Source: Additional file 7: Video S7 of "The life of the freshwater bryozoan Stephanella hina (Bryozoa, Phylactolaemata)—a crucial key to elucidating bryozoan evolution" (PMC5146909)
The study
The authors collected colonies of Stephanella hina from ponds in Japan, mainly on wood, and filmed living animals to document their behaviour and colony form. Each individual (zooid) has a crown of feeding tentacles (lophophore) and a digestive tract, together the main soft parts (polypide). The living body wall is the endocyst; the secreted outer layer is the ectocyst, here transparent and jelly-like, visible mostly by particles stuck to it. Zooids can carry floatoblasts, circular free-floating dormant bodies.

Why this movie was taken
It is part of the description of the ectocyst and of zooid behaviour. A zooid is tapped mechanically with a needle. Filmed live with a Nikon J1 camera on a Nikon SMZ 1500 stereomicroscope; single view, natural colours, no stain or fluorescent marker mentioned. Frame interval and scale are not given; many frames are repeats.

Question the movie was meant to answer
How does the zooid respond to tapping of different strengths, and how are the body wall and the ectocyst placed relative to each other meanwhile?

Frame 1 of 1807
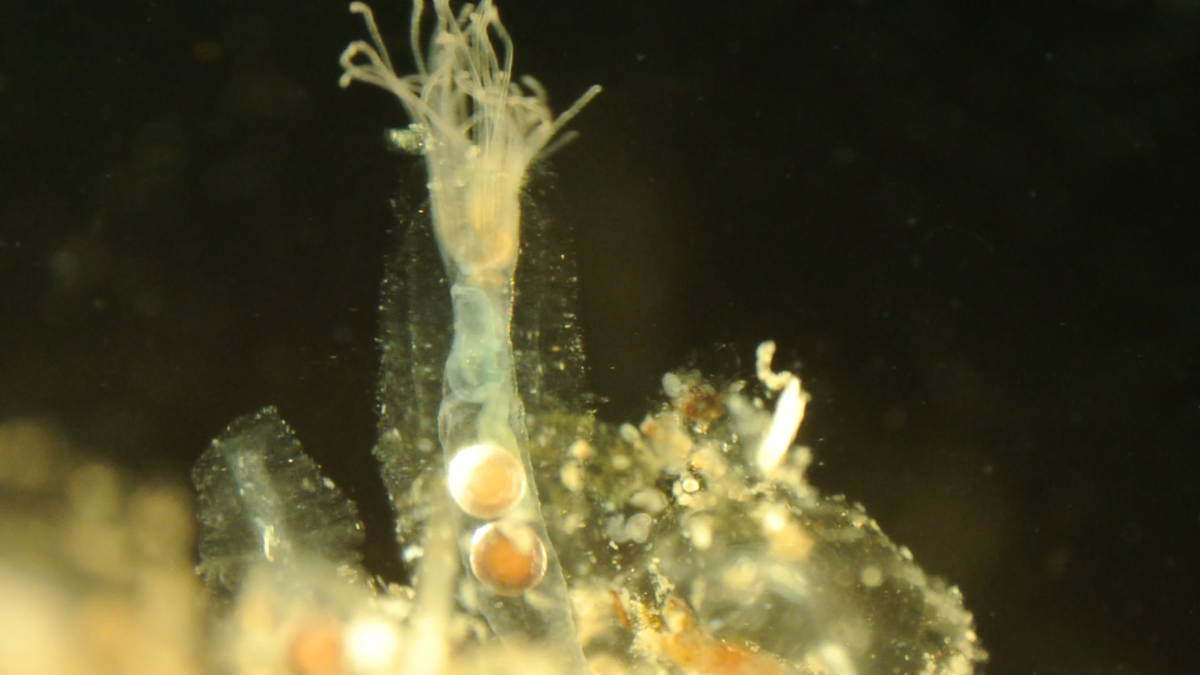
The zooid is out of its shelter with its polypide everted, before any tap: the lophophore stands clear at the top, and no needle is in view. Its tentacles are loosely gathered, some with curled tips, so it is extended but perhaps not in a fully spread feeding posture. In phylactolaemates generally, muscles of the body wall squeeze the coelomic fluid and push the polypide out, tentacle cilia then draw food toward the mouth, and retractor muscles running from the body wall to the polypide can pull it back quickly. A ganglion near the mouth coordinates this.

Below the lophophore, the gut shows through the slender, transparent endocyst, and two round floatoblasts lie one behind the other in the coelom beneath it. Around this tube stands a much wider sleeve, the jelly-like ectocyst, outlined by adhering particles. A fine lengthwise line runs inside its flank, well outside the endocyst, so the sleeve itself probably has layers: in sections of this species the ectocyst is a set of concentric tubes with little contact to the epidermis (PMC7654017). How much of the remaining gap is jelly or open space cannot be told here. A shorter particle-studded sleeve nearby has no extended lophophore, so its zooid is probably withdrawn or absent.

Tapping will test whether the response is graded, from tentacle folding to full retraction, and whether the endocyst slides inside a stationary ectocyst or drags it along.

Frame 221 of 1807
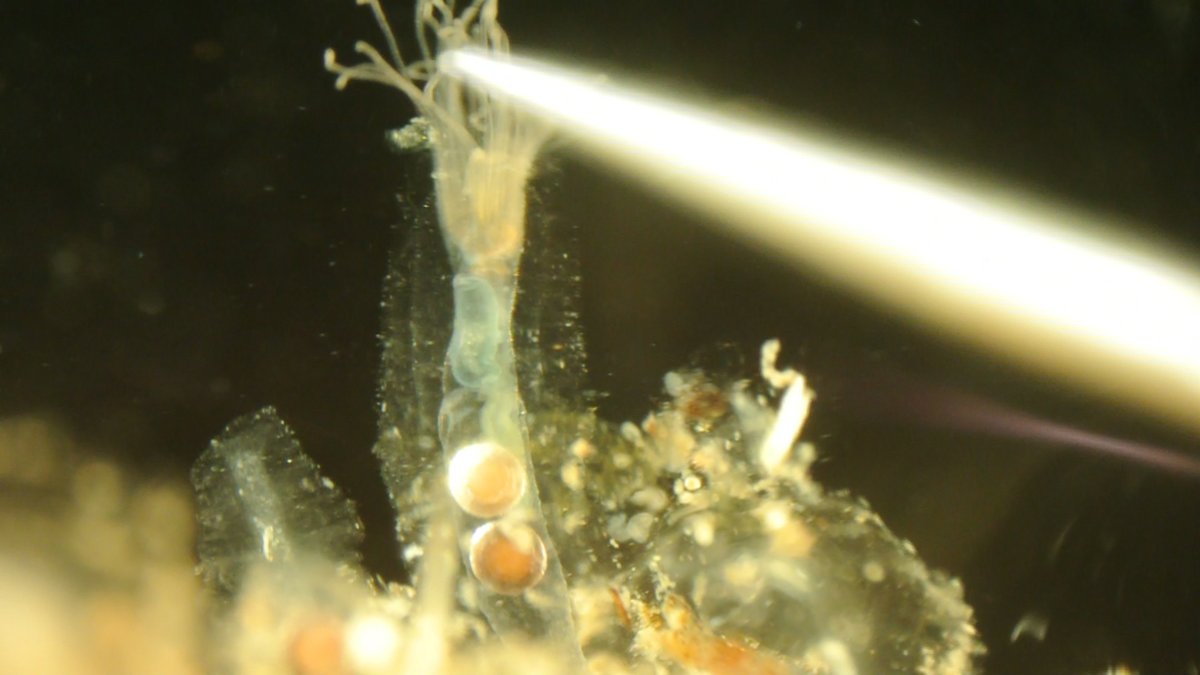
The zooid keeps its polypide everted although the needle has already tugged its crown and now lies at the lophophore again. When the needle first arrived, the near-side tentacles were drawn out toward its shaft and then sprang back, and a jolt shook the particles on the ectocyst and the colony debris beside it. Contact therefore did occur, even though the out-of-focus tip does not show whether it is touching at this moment. The crown has not folded, and the small differences in the far-side tentacles could be passive pushing, water movement or their own bending.

Neither that pull on a few tentacles nor the shaking reached the threshold for the retractor muscles. In other phylactolaemates, strong disturbance brings fast withdrawal, and tolerating weaker touches would spare lost feeding time.

The gut has changed outline below the lophophore, with its bulges and constrictions rearranged, probably through peristalsis, which need not be related to the needle. The floatoblasts, endocyst and particle-marked ectocyst keep their relative positions, so whether the endocyst slides within the ectocyst remains untested.

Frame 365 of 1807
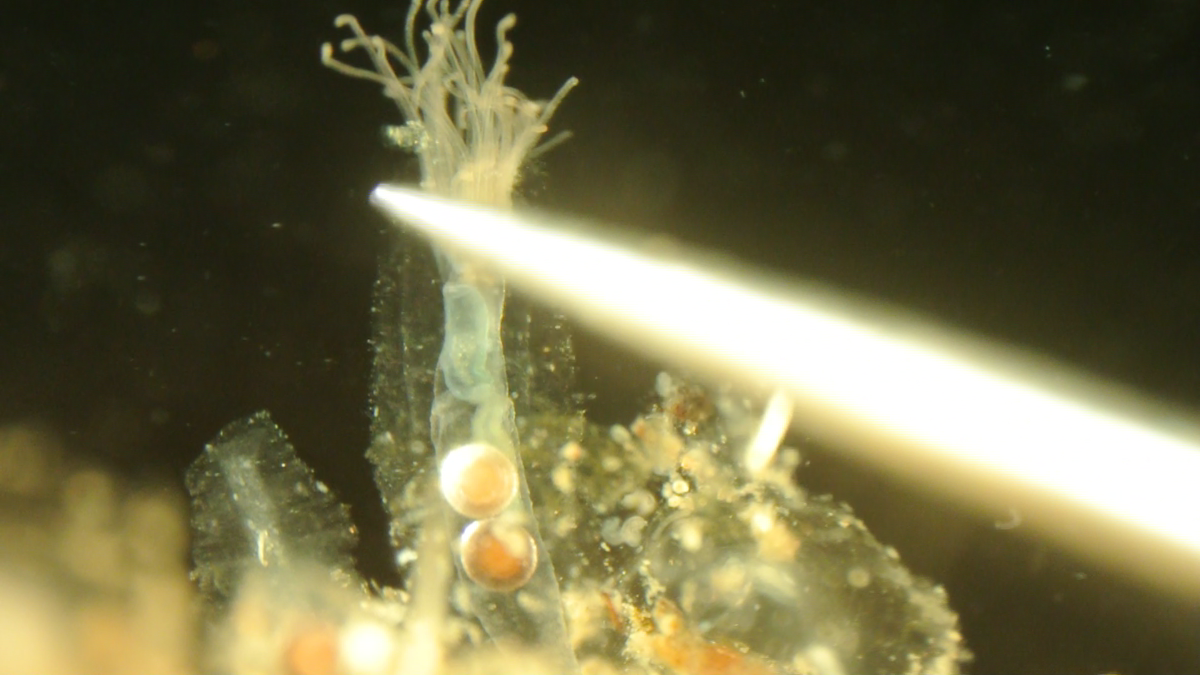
The zooid keeps its polypide everted through repeated needle passes, so this handling still has not triggered the retractor muscles. Contact is clear: shortly before the current frame, the needle pressed into the tentacles and the crown leaned away, then returned close to its earlier posture once the tip moved on. The lean is probably passive bending, with coelomic fluid pressure and the flexible body wall restoring the upright position, though a small muscular contribution cannot be excluded. The tentacles have not folded into a bundle.

The needle now crosses the neck just below the lophophore, where it could be touching the endocyst or only lying in front of it. The gut and both floatoblasts keep their depth in the tube, which argues against even partial withdrawal. The crown was displaced far more than the ectocyst, so the everted part can bend freely above its sleeve, but sliding of endocyst within ectocyst remains untested.

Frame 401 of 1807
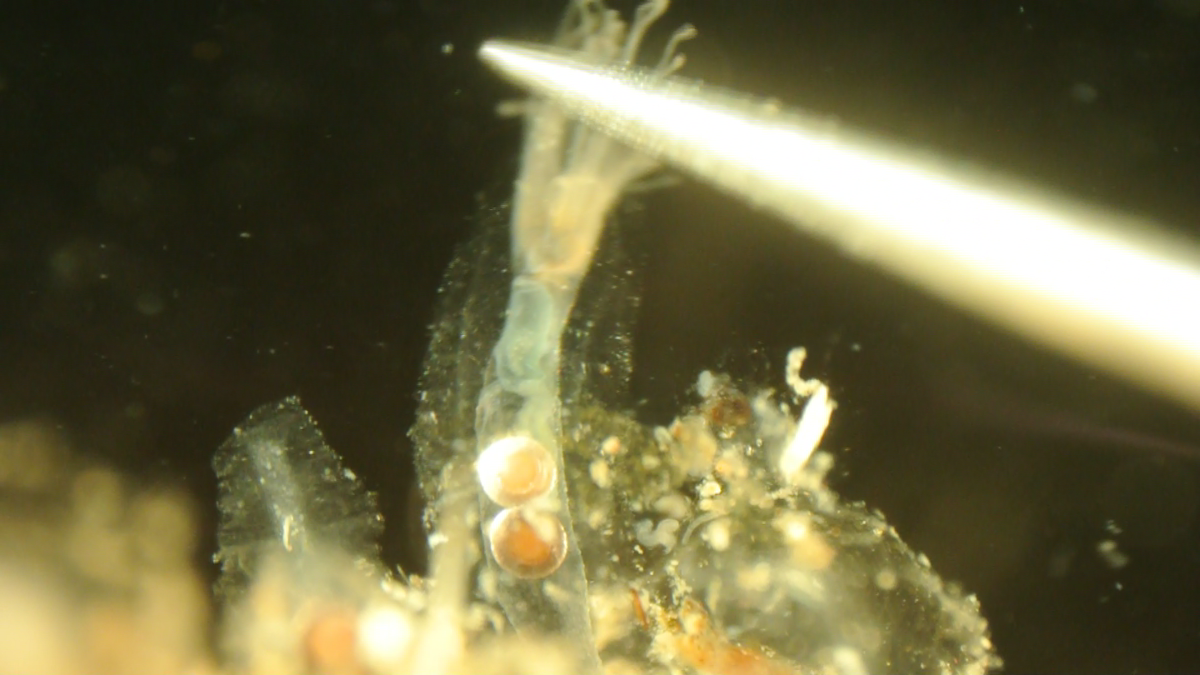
The zooid still does not withdraw, even though the needle now drags its whole crown sideways. For most of this interval the needle passed across and beside the tentacles with little effect. Then, within a few frames, the upper body bent toward the side from which the needle enters, as the tip moved the same way. The timing and direction fit passive hooking rather than an active turn. The tentacles are drawn into a narrower sheaf, probably squeezed by the needle rather than folded by their own muscles. The gut and floatoblasts keep their spacing, which argues against retractor shortening.

The ectocyst now tilts too: its particle-marked flanks follow the endocyst, though less far than the crown. The neighbouring sleeve and surrounding colony shift only slightly, so overall movement explains part of this but not the bend. The ectocyst is therefore flexible and mechanically coupled to the zooid sideways, perhaps through jelly or simple contact. Lengthwise sliding remains untested.

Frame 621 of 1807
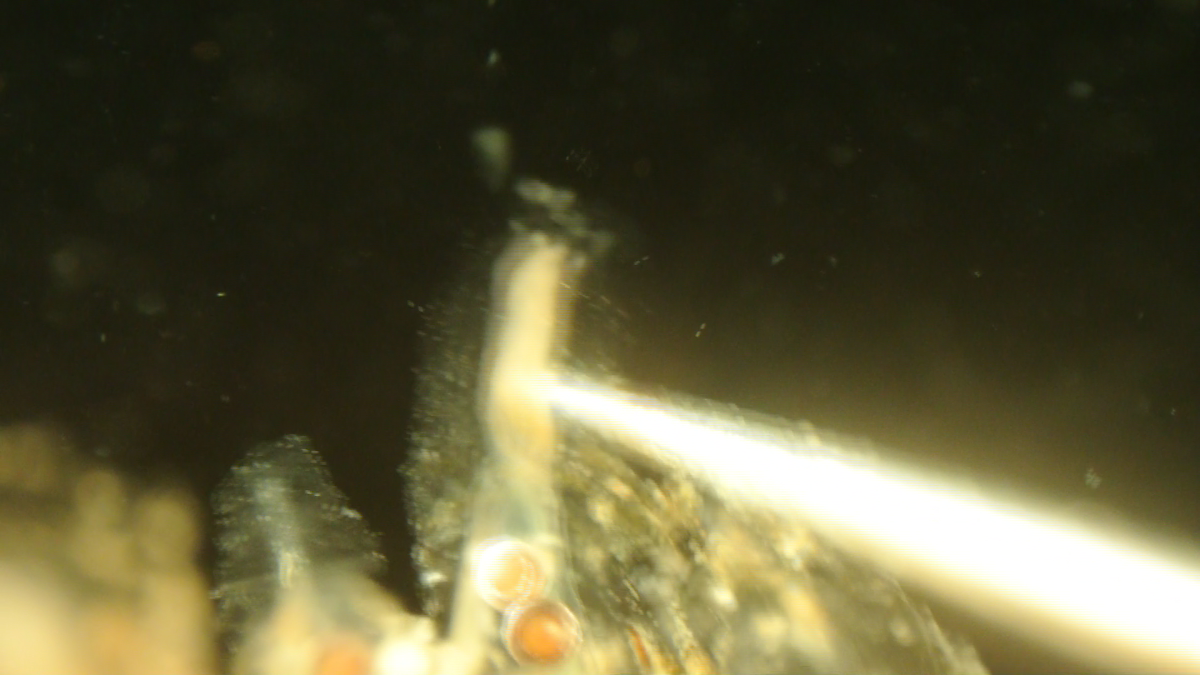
The zooid has now withdrawn its polypide, and the pull-in was fast. The needle dragged the crown on toward its own side and let go; within about eight frames the open lophophore became a narrow tentacle bundle inside the tube, its tips near the ectocyst opening. This is probably retractor muscle contraction, with the polypide folding inward. Dragging the whole trunk seems to have crossed the threshold that touches and tentacle tugs did not, though earlier contacts may have added up. The particles above the opening probably include the clump that clung beside the extended crown, left behind as the polypide went down.

The gut is now crowded lower, and the floatoblasts dropped in the same moment, the lower one by about three quarters of its diameter. They may have been pushed by the descending gut or moved with the funiculus, the cord from gut to body wall in which floatoblasts form (PMC7654017). The ectocyst keeps nearly its former height, so the polypide slid lengthwise within it; how far the endocyst itself moved is unclear.

Further taps at the opening drive the zooid no deeper, and it only creeps slightly upward again. In the latest tap, against the tube's side, the colony shifts down and the tube is pressed further, so the floatoblasts' extra drop is mostly passive.

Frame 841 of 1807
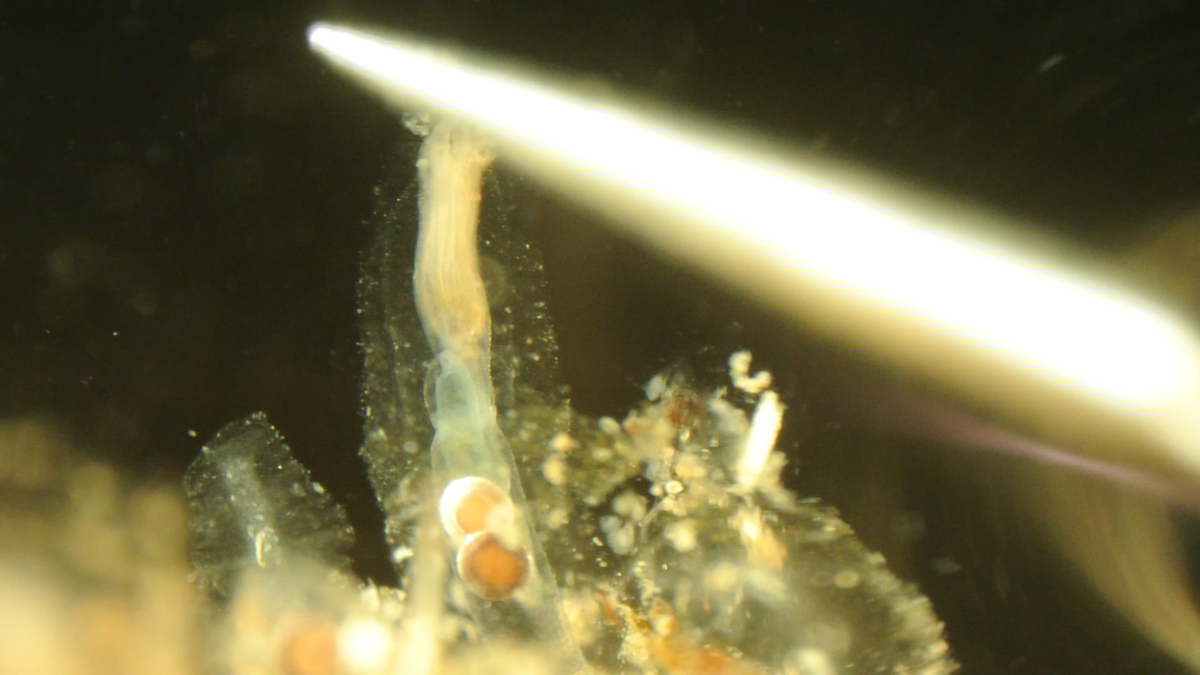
The zooid has already begun to push its polypide back out, despite repeated taps near its opening. Measured against the neighbouring sleeve, the tentacle tips have risen by more than one floatoblast diameter, steadily rather than in one jump, and the still closed bundle now stands at and just beyond the mouth of the tube. The gut, crowded after withdrawal, has drawn out again between bundle and floatoblasts. Body-wall muscles are probably raising coelomic pressure while the retractor muscles relax, and these taps do not stop it.

The tap against the flank bent the tube away and pushed it and the floatoblasts down; part of their later rise is recoil. But the floatoblasts go on rising after the tube has settled, and the lower one returns to about its depth before withdrawal, so they move with the re-everting polypide. Later pressing at the top causes only small, reversed dips.

The ectocyst still stands around the zooid at its former height. A fine line runs inside its particle-marked flank while the thin endocyst is seen separately, close to the gut, so that line is probably a layer of the ectocyst and not the body wall. Whether the endocyst slides within the ectocyst is not yet settled.

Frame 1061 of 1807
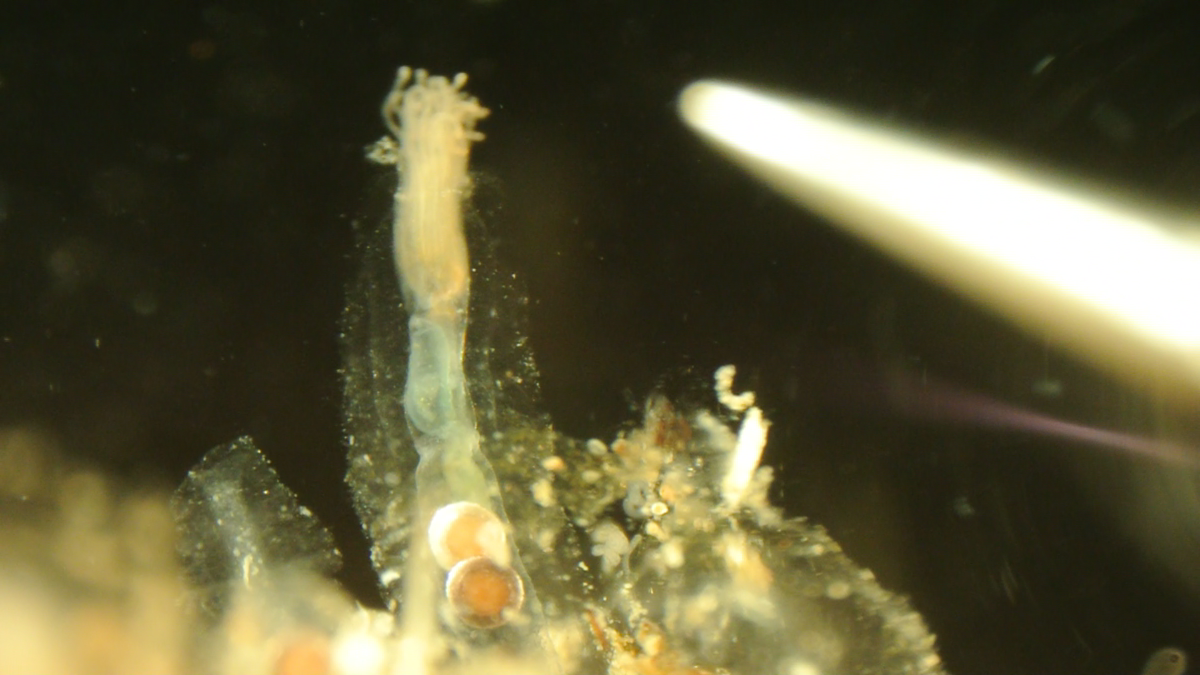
The zooid keeps everting its polypide: the tentacle bundle now projects well beyond the ectocyst, its tips loosening and curling outward, although the crown is still closed. Allowing for a downward shift of the whole colony, the tips have risen by roughly another floatoblast diameter, and the rise continues while the needle taps them. Body-wall muscles are probably raising coelomic pressure as the retractors relax, which fits this slow extension after a rapid retraction.

Partway through, the needle drags the bundle and bends it toward the needle's side, the ectocyst tilting with it. Once released, the zooid straightens and stands further out than before. Shortly before the current frame a much harder blow swings the whole zooid to and fro, yet within a few frames it is upright and just as far out. Shaking alone therefore does not trigger withdrawal, as in companion footage of shaken colonies, where zooids stay out. The earlier pull may also have gone unanswered because it was weaker, the closed bundle is less exposed, or the response has habituated.

The floatoblasts hold their depth while the gut above them stretches, so the polypide moves lengthwise within a nearly stationary ectocyst. The endocyst stays close to the gut, well inside the flank; whether it slides remains unresolved.

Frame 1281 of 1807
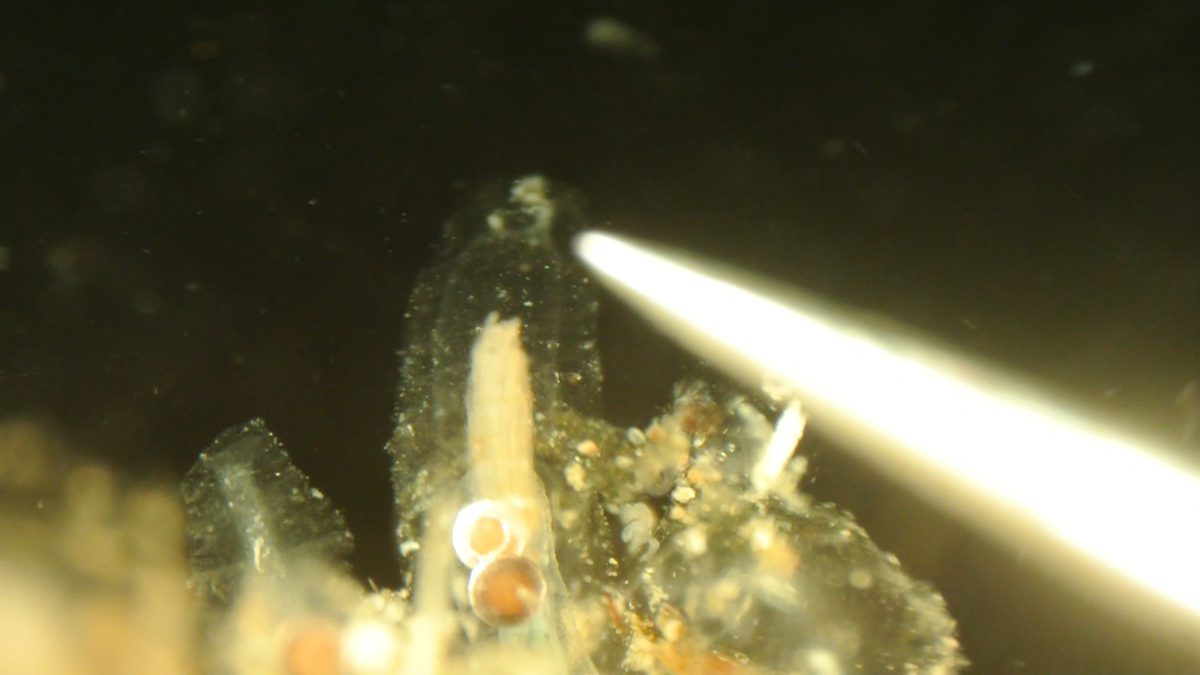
The zooid withdraws again, in two steps, and ends deeper than after the first retraction. Its bundle stays outside while the needle sweeps across and then comes alongside. A violent sideways stroke then drags the zooid over toward the needle's side, and within about eight frames the bundle is inside the tube. A later jolt that shakes the whole colony changes nothing, but soon after, as the needle works at the apex, the tips sink further, leaving a clear space beneath it. Retractor muscles are probably contracting in stages, though tap force cannot be measured here. The renewed response weakens my suggestion of habituation, and again a pull on the body, more than shaking, precedes it.

The floatoblasts drop with the first step, then climb back during the second while the polypide goes on down. The gut, first coiled above them, slides past and now lies largely at or below their level, which probably frees them to rise.

The ectocyst remains a tall dome of nearly unchanged height and width, tilted slightly toward the needle, so deep retraction does not pull it down. The endocyst shows beside the floatoblasts and close around the bundle's base, far inside the flank; it cannot be followed into the clear space above.

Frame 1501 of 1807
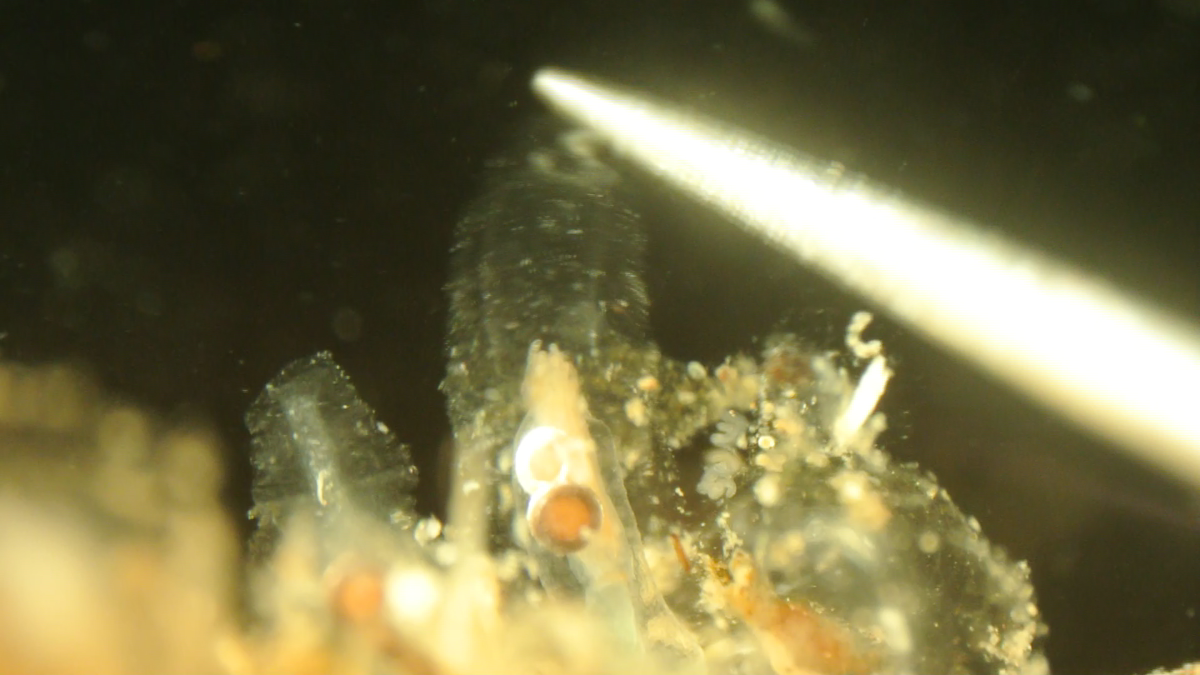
The zooid pulls its polypide still deeper: the tentacle bundle now shows only about half its former length above the floatoblasts, its base hidden behind them. Most of this descent comes early, and its largest step follows when the needle hooks the apex and bends the whole outer tube toward its own side. A pull on the ectocyst alone may thus be sensed below, perhaps through the strain it puts on the body wall. The bundle then sinks only slowly, even as the needle works along the lower flank and moves the colony, suggesting the retractor muscles are near their shortest length. It does not rise while the needle is away, so continued contact is not needed to keep it in; the muscles may still be active, or coelomic pressure has not been rebuilt.

The floatoblasts finish their small rise and then hold their place, so the polypide moves past them. The ectocyst remains tall, and its streaked particles now show it shaking with a tap near its apex. Fine lines inside its flanks reach toward the apex above the bundle. The flank line lay at the same depth when the endocyst was plainly visible against the gut, so they are most likely an inner layer of the ectocyst. The endocyst beside the floatoblasts instead curves in toward the bundle, so it has probably drawn down with the polypide and left the upper tube empty.

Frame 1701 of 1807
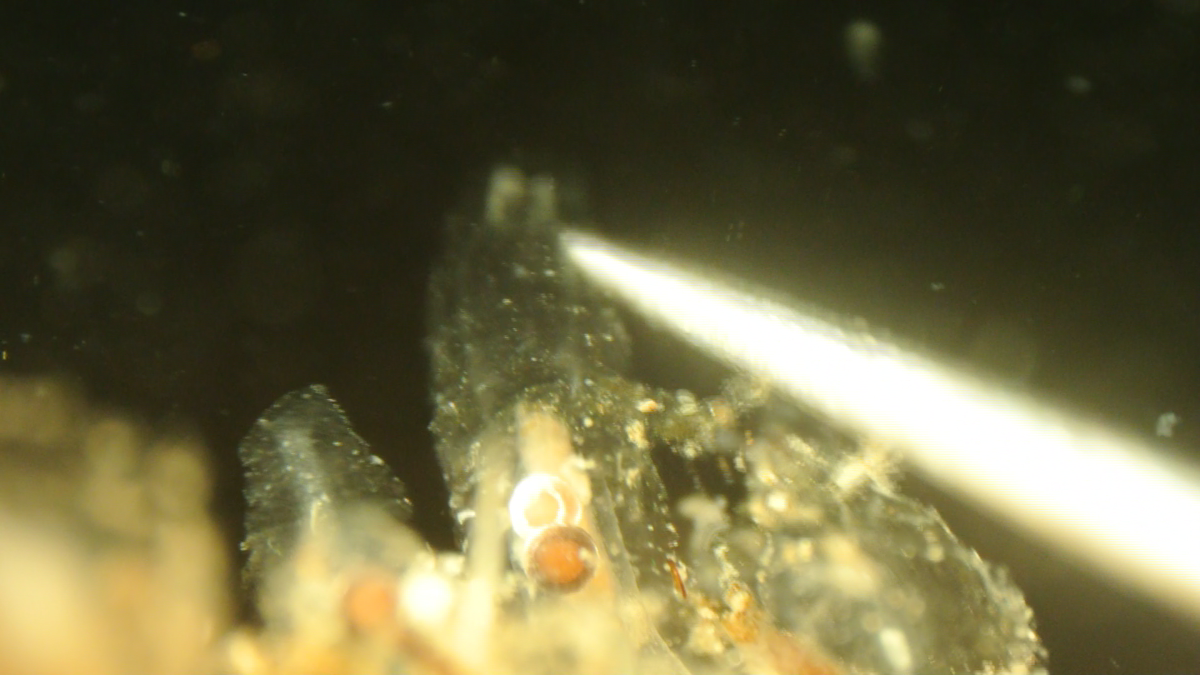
The zooid keeps its polypide deeply retracted while the needle bends its outer tube. The tentacle bundle stays just above the floatoblasts, with almost the same length showing, and it does not rise when the needle is lifted away. This fits retractor muscles already near their shortest length, so further taps can add little.

The ectocyst leans over, straightens within a short interval, swings toward the needle's side and straightens again. It is now pressed aside while the colony dips, so the lower position of bundle and floatoblasts is mostly passive. Its recovery probably reflects elastic jelly.

While the tube stands upright, a paired inner outline runs continuously along its length and converges near the apex, set apart from the particle-marked flanks. Its distance inside the flank matches the line seen when the polypide was out and the endocyst lay against the gut, so it is probably the ectocyst's inner layer, now bounding an empty channel. The living wall can be followed only beside the floatoblasts, where it bends in toward the bundle. The two layers thus seem free to part lengthwise, as expected from sections of this species, where the ectocyst has little contact with the epidermis (PMC7654017).

